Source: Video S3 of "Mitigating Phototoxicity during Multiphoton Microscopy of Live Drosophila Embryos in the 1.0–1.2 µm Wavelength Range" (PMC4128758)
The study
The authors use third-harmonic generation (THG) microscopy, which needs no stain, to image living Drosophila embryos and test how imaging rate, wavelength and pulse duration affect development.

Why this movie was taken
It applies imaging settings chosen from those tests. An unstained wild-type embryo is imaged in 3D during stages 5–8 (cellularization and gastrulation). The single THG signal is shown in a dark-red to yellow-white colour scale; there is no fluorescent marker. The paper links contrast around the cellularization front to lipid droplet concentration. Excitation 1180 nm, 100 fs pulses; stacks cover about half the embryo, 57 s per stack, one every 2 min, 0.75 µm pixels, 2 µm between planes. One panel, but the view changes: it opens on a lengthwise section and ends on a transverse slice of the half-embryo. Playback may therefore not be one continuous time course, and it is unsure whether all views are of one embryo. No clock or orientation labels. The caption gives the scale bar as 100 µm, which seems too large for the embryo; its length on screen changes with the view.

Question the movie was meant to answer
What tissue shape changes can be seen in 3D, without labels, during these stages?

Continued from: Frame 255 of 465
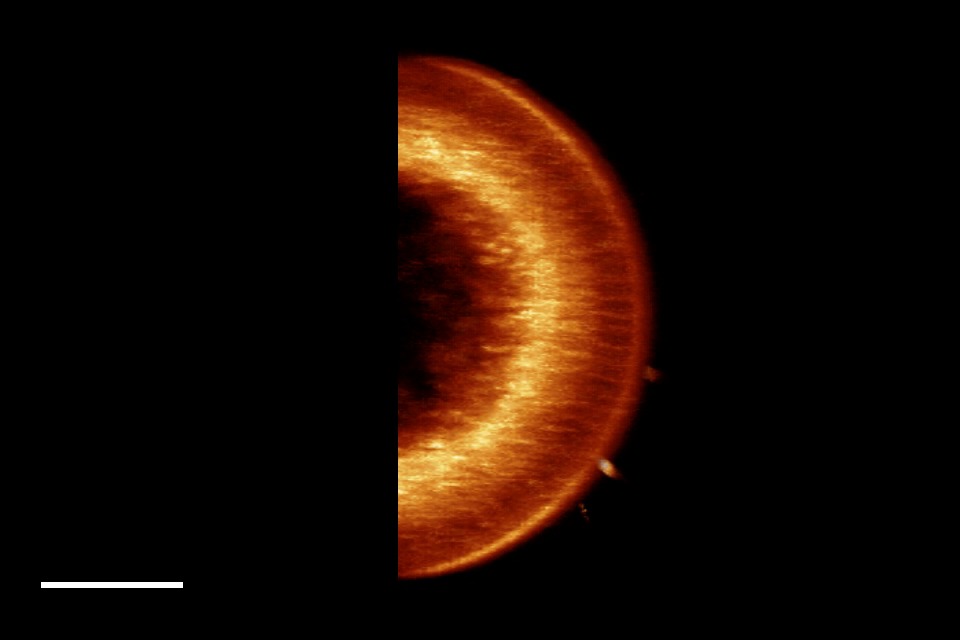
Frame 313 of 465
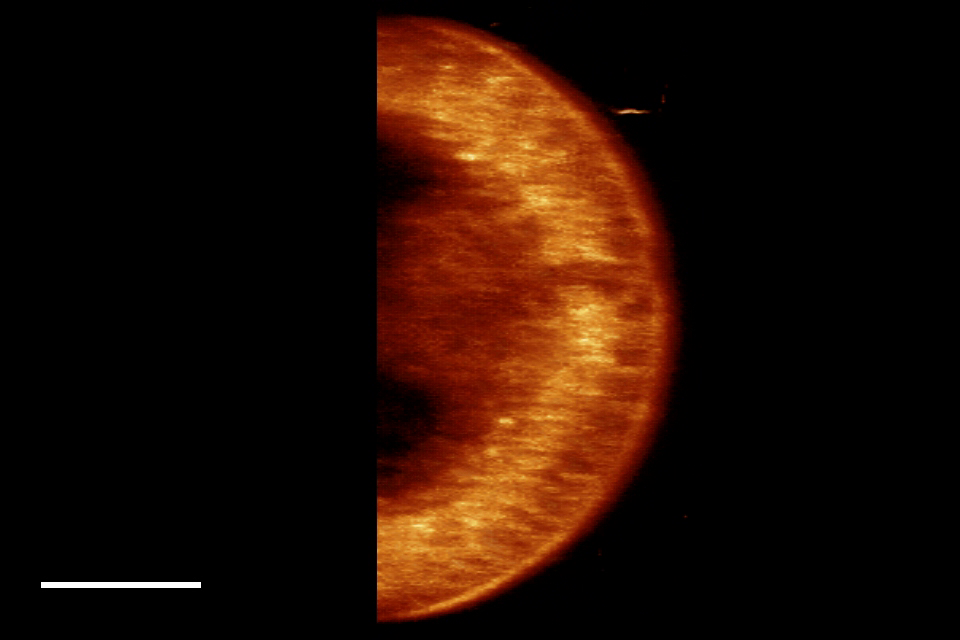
Gastrulation has now begun: ventral cells have folded inward and taken the prospective mesoderm inside, which places the ventral midline near mid-arc. Each stack is held for three frames, so at one stack per 2 min this took about 36 min. For some 14 min the droplet band stays unbroken. Over the next 10 min its ventral stretch alone sinks from about 36 to 57 µm below the surface, fades and opens into a gap, as a broad, droplet-poor mass pushes into the yolk. In other embryos, Twist and Snail activate apical myosin, and ventral cells lengthen for 10–12 min before internalizing (PMC8896829). The sinking fits cell contents pushed basally, though constriction itself is not resolved.

The band's cut ends bend toward the surface, then draw together over about 10 min, leaving a dim cleft, probably the midline seam. A dark spot about 6 µm wide, just under the surface on this line while the gap is open, may be the furrow's groove; elsewhere the envelope keeps the edge smooth.

Meanwhile the flank band's yolk-side border draws outward by up to about 10 µm before partly recovering, probably because ectoderm cells shorten, as reported elsewhere even without mesoderm invagination (PMC8896829). Flank droplets also start spreading outward while the furrow is open. Dark spots beside the seam are more likely nuclei than dividing cells, since no divisions occur during furrow formation in other embryos (PMC9081377).

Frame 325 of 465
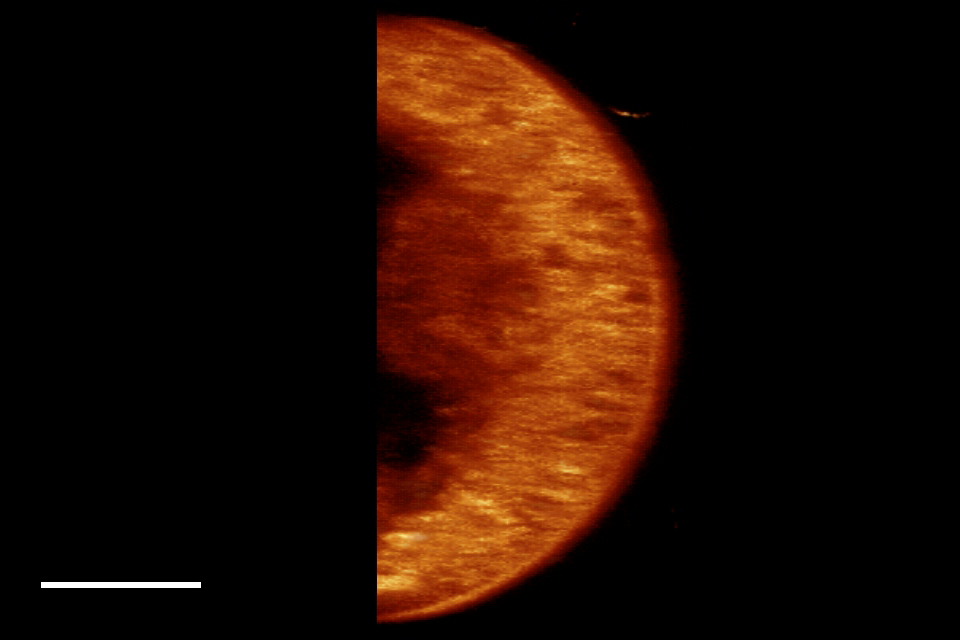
The ventral epithelium has closed over the internalized mesoderm, and the outward spread of its lipid droplets, already under way on the flanks while the furrow was open, now goes to completion. Over about 8 min the midline cleft narrows, fills in and is no longer traceable as a continuous seam. On the flanks, droplet signal goes from about even through the depth of the layer to stronger in its outer third than its inner third. Known work describes this reversal: net transport along microtubules is basal in early cycle 14 and turns to the minus end, apically, later in that cycle (PMC2582182). Cells moving through a fixed slice during germ band extension could add to the mixing, but this section cannot show movement along the embryo.

The flank layer's yolk-side border, which had drawn outward during folding, now lies a few micrometres deeper again, so the ectoderm has probably lengthened back, though droplet movement alone could shift that border.

Dark oval spots remain among the droplets, probably nuclei or rounded cells. Some lie deeper near the former seam, so not all belong to one aligned row. The dim mesodermal mass still separates two dark yolk regions, with no clear sign yet that it has spread into a layer.

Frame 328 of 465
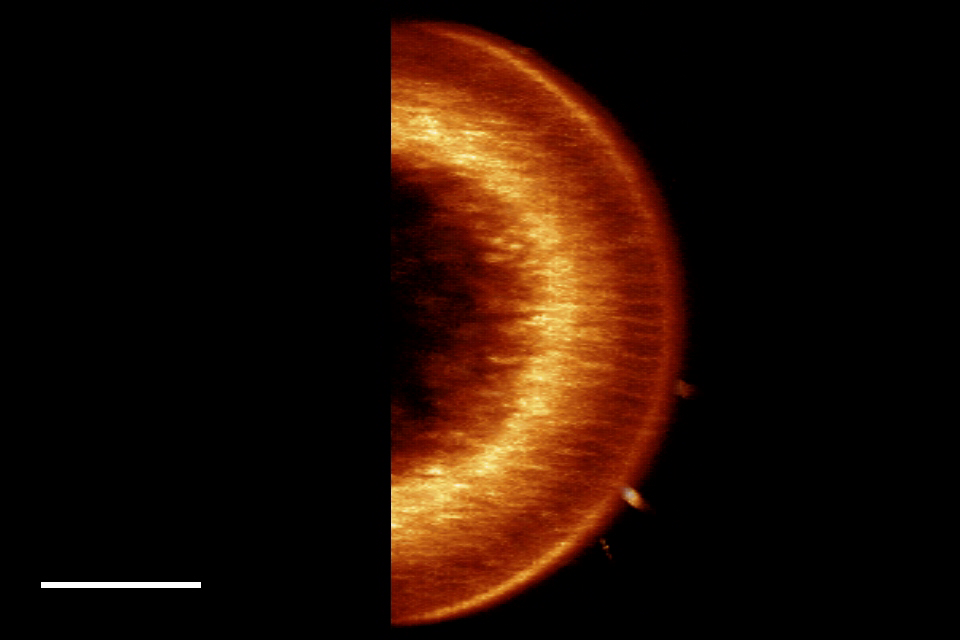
The embryo has not undone gastrulation. The movie has jumped back to the start of the recording, and the same embryo is shown again as a cellularizing blastoderm. In one step the internalized mesodermal mass is gone, the lipid-droplet band is again bright and unbroken, and the cortex is dim. The bodies outside the envelope and the fine texture of the section match those seen just before gastrulation began, so this is the same slab at the same moment, not a second embryo or another trunk level.

Cellularization looks well advanced. Droplets are concentrated next to the yolk and thin out toward the surface, with thin radial streaks between dark, elongated spaces that are probably nuclei in forming cells. If the embryo is about 180 µm wide, the dim outer layer at the flanks is roughly 15–20 µm deep, as before. No patch flattens or indents. Because it is a replay, this adds no second baseline, and mid-arc is already known to be ventral.

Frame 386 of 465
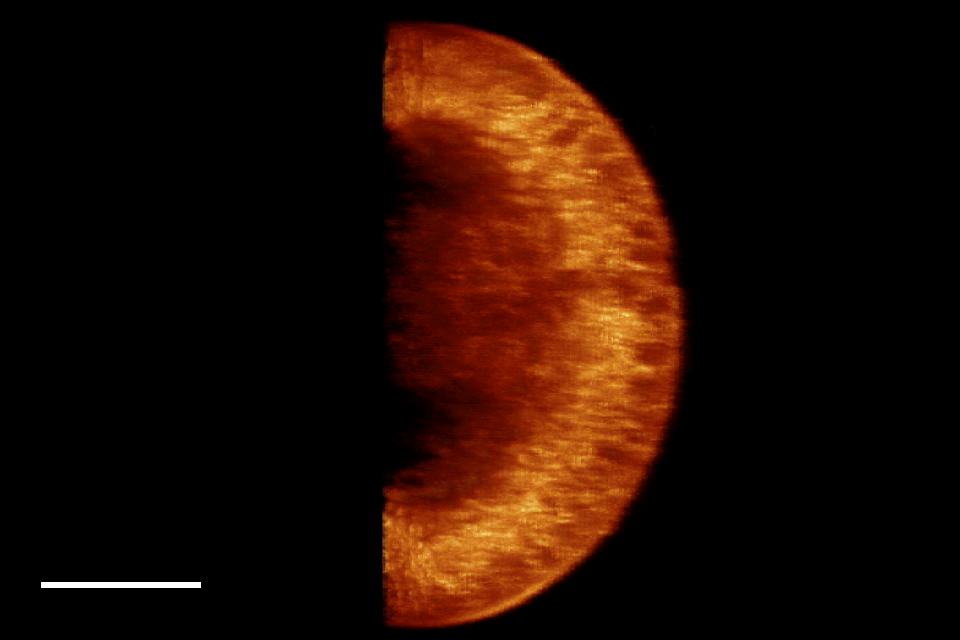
The same ventral cells fold inward again, because this interval replays the first 38 min of the recording while the slab tilts and returns. It is therefore a second look at one gastrulation, not a repeat in another embryo. The lipid-droplet band stays unbroken for about 14 min, then loosens at the ventral midline and opens into a gap as the broad, droplet-poor prospective mesoderm pushes into the yolk. At a similar tilt before and after, the band is whole and then split, so turning the view cannot explain the gap. The flank bands then converge, leaving a narrow, dim cleft, probably the midline seam, which is already fading.

The tilt brings more of the slab's outer face into view while the band is opening. That face stays smooth, with no groove across it, probably because the envelope covers the fold.

Droplets again spread through the outer cortex, consistent with net apical transport that starts while the furrow is open; since the stacks are the same, this gives no independent support. Dark rounded spots among them are probably nuclei. The external bodies come and go at the same moments as before, which is why they identify the replay.

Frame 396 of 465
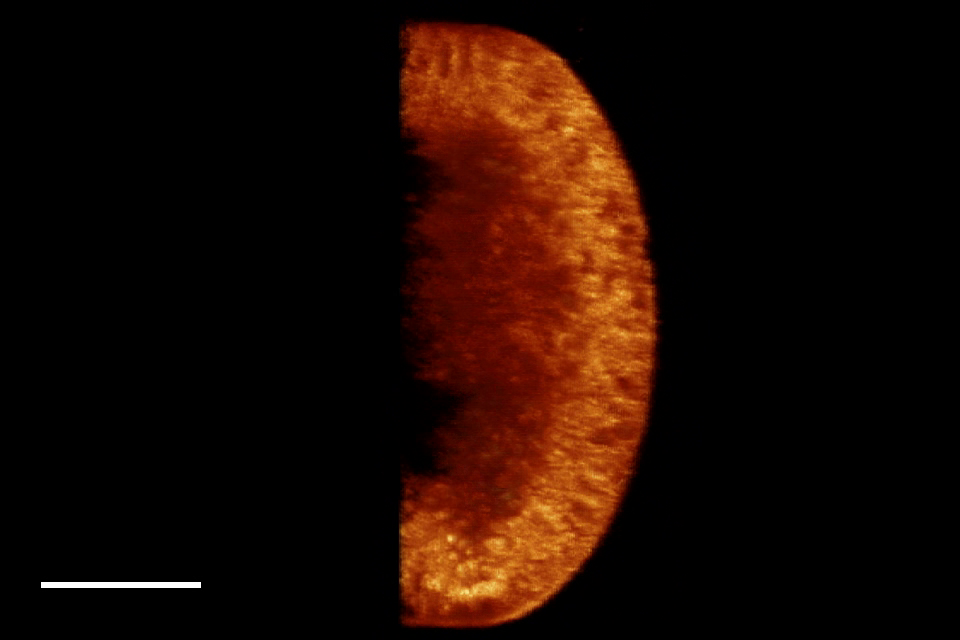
The midline seam has now merged into the closed ventral epithelium, and droplets remain spread through the depth of the cell layer. The dim cleft fades early in this interval, and the droplet signal becomes more even from the yolk side almost to the surface. This fits continued net apical transport, though cells moving through the slice could also contribute. The arc narrows while its height holds, so the view is tilting and the epithelium has not been shown to thin.

Many small dark spots sit just beneath the ventral surface, probably nuclei, with some rounded dividing cells possible. On one lateral flank, dark radial slots about 5 µm apart (if the embryo is 180 µm wide) suggest still-columnar cells. On the other, coarse bright granules accumulate, perhaps clustered droplets or yolk vesicles.

The internalized mass is less sharply set off from the yolk. Mesoderm may be loosening and starting to spread, as in other embryos, but individual cells are not resolved and the tilt also blurs its edge.

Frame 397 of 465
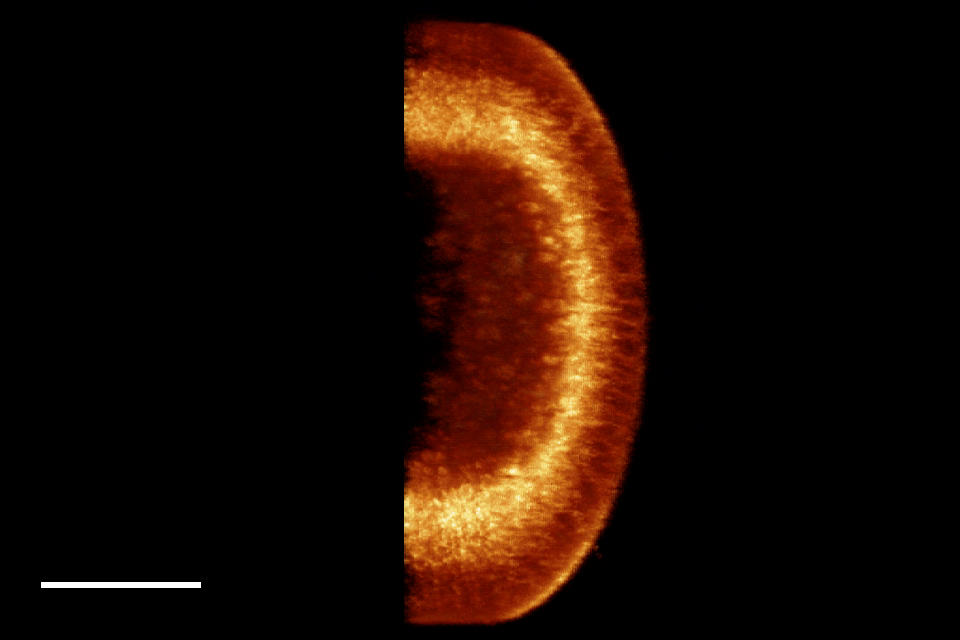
The embryo has not reversed gastrulation. The movie has returned once more to the start of the recording, still at the tilt it had just reached, so the same slab of the same embryo is again a cellularizing blastoderm. Between consecutive frames the internalized mesodermal mass is replaced by evenly granular yolk, and droplets go from filling the cell layer to forming an unbroken basal band beneath a dim cortex. Neither mesoderm return nor droplet transport could do this in one step.

The jump sets the first and last stacks side by side, about 44 min apart at the same tilt, and shows how strongly droplet position marks stage: basal before folding, and spread through the cell layer after the mesoderm is inside. The spreading itself began earlier, while the furrow was still open. Thin radial streaks separate dark, elongated spaces, probably nuclei in forming cells. If the embryo is about 180 µm wide, the dim layer at the flanks is roughly 16 µm deep, as expected for the same moment seen before. No patch flattens or indents, and ventral lies near mid-arc, as established.

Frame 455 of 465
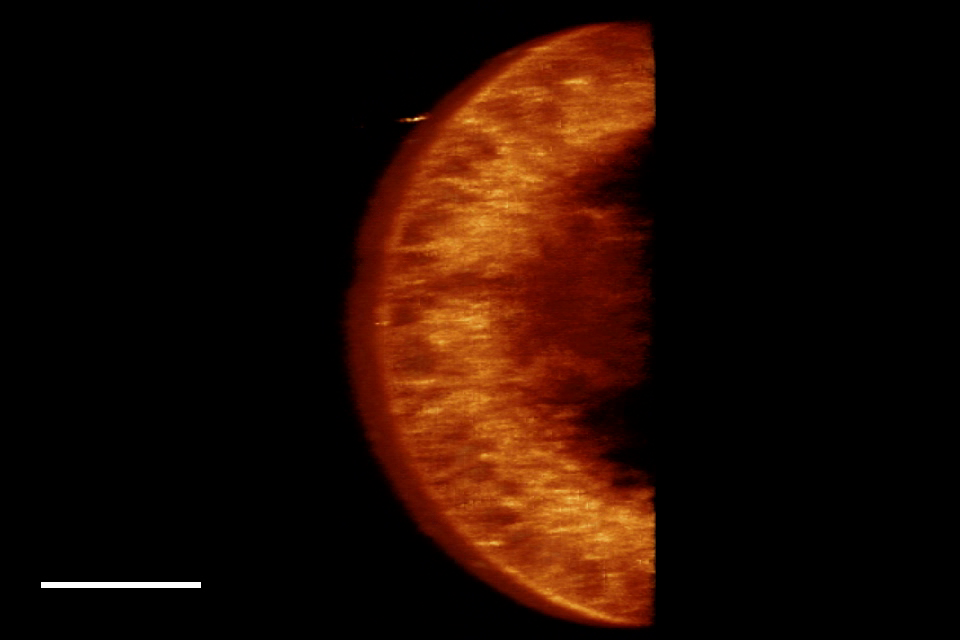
The same gastrulation is now seen from the opposite end of the trunk slab, and ventral cells fold inward there too, near mid-arc. The slab passes edge-on while the lipid-droplet band is still unbroken. The band then loosens at mid-arc and shifts deeper, while the band beside it stays nearer the surface. That contrast within one section cannot come from tilt and fits ventral cells lengthening as their contents move basally; apical constriction itself is still unresolved.

The band next opens as the droplet-poor prospective mesoderm pushes into the yolk, leaving dark yolk on both sides. The cut ends of the band bend toward the surface, probably where neighbouring cells are drawn to the midline, and nearly meet at a narrow, dim cleft, probably the closing seam. The gap narrows to this cleft about 34–36 min into the recording, the same stacks as at the first end. The fold therefore closes together, within about 2 min, across the roughly 35 µm between the two ends.

Droplets spread outward among dark ovals, probably nuclei, again consistent with net apical transport. The dim rim, widest at mid-arc, is probably the slab's outer face turning into view, not an added cell layer.

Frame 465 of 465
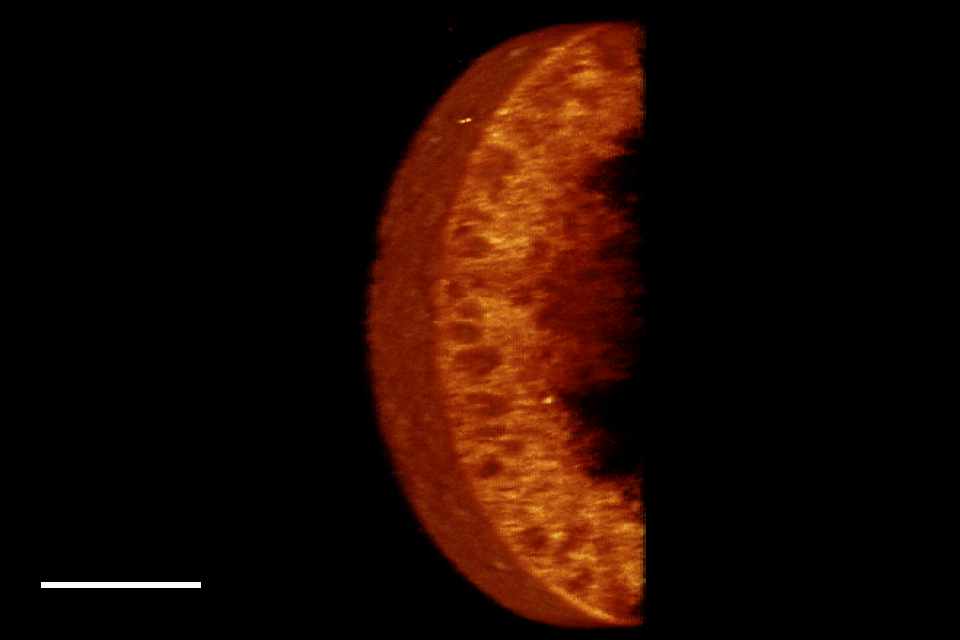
The ventral epithelium has nearly completed its seal over the mesoderm at this end of the slab too: over about 6 min the midline cleft fades to a faint trace, and droplets fill more of the cell layer up to its outer margin, consistent with continued net apical transport. Large, rounded dark ovals now line up beneath the ventral surface. If the embryo is about 180 µm wide, they lie roughly 8–13 µm apart, wider than the 5–6 µm columnar spacing before folding. They could be interphase nuclei outlined by the droplets that now surround them, or cells rounding up for the first post-cellularization mitoses, which occur in local domains in other embryos. No oval is seen to divide, and without a DNA or spindle marker neither reading can be chosen.

The internalized mesoderm still separates two dark yolk regions, and its spreading is not demonstrated. The dim rim widens as the arc narrows, supporting the outer-face reading rather than epithelial thinning. Across three views of one 44-min recording, native lipid contrast follows mesoderm internalization and closure, but not apical constriction or germ band extension.

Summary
A Drosophila blastoderm becomes an epithelium as membranes grow between its cortical nuclei, then folds its ventral cells inside as mesoderm. Native lipid droplets reveal this. In frames 1–258 the embryo does not visibly develop while the view turns. Its droplets form an unbroken band between dim, streaked cortex and yolk, fitting known net basal transport during cellularization.

One developmental sequence follows and is shown three times: frames 259–327 square-on, 328–396 while tilting, and 397–465 turning to the opposite end of the same trunk slab. Each showing has the same 23 stacks, held three frames each, so it spans about 44 min at one stack per 2 min. The band stays whole for about 14 min. Its ventral stretch then sinks about 20 µm over 10 min and opens as the droplet-poor prospective mesoderm pushes into the yolk. Flanking epithelium converges on a narrow cleft by about 34–36 min. On the flanks, the droplet layer thins by about a fifth during folding, probably as ectoderm cells shorten, then recovers. Droplets start spreading outward while the furrow is open and fill the layer as the cleft fades, probably through net apical transport. In other embryos, Twist and Snail drive the folding through apical myosin.

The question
The movie answers partly. Without labels, it shows a smooth columnar blastoderm (frames 1, 109, 255), then ventral internalization, convergence of neighbouring epithelium and near-complete closure, at both ends of one roughly 35 µm trunk slab. Frame 328 against frame 386, and frame 397 against frame 455, give clear before-and-after comparisons, but of one embryo, so the runs are not replicates. The whole-embryo views show an unfolded embryo, with a cell-like surface mosaic of about 5–6 µm spacing around frame 54; the folding itself appears only in the slab. Apical constriction, membrane tips, mesoderm spreading, the cephalic furrow and germ band extension are not demonstrated. Signal loss in deep yolk and blur along the imaging axis limit detail.

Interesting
1. Droplets begin to spread through the flank epithelium before the mesoderm is enclosed. A companion recording from the paper (Video S4) suggests the spread does not need the furrow: in a *sna* mutant that forms no ventral furrow, the dim rim also fills with signal, somewhat later than in the wild type beside it. A developmental clock is therefore likelier than closure as the trigger, though that mutant makes other folds and is one embryo. Track dyed droplets in several *twist snail* embryos, and in *halo*, *klarsicht* or *BicD* mutants.

2. The internalized mass becomes droplet-poor. The ventral part of the band first moves inward with the folding cells, then fades. Its droplets may disperse, stay behind or be used differently, and signal loss with depth could contribute. Moderately sure of the contrast, unsure of the cause. Count dyed droplets per membrane-labelled mesodermal cell, and image from the opposite side or in fixed sections.

3. Large dark ovals line the closed ventral surface at frame 465, spaced more widely than columnar cells before folding. They could be interphase nuclei outlined by droplets, or cells rounding in a ventral mitotic domain. Low confidence. Add histone and tubulin markers, and test whether they persist in *string* mutants, which block these divisions.

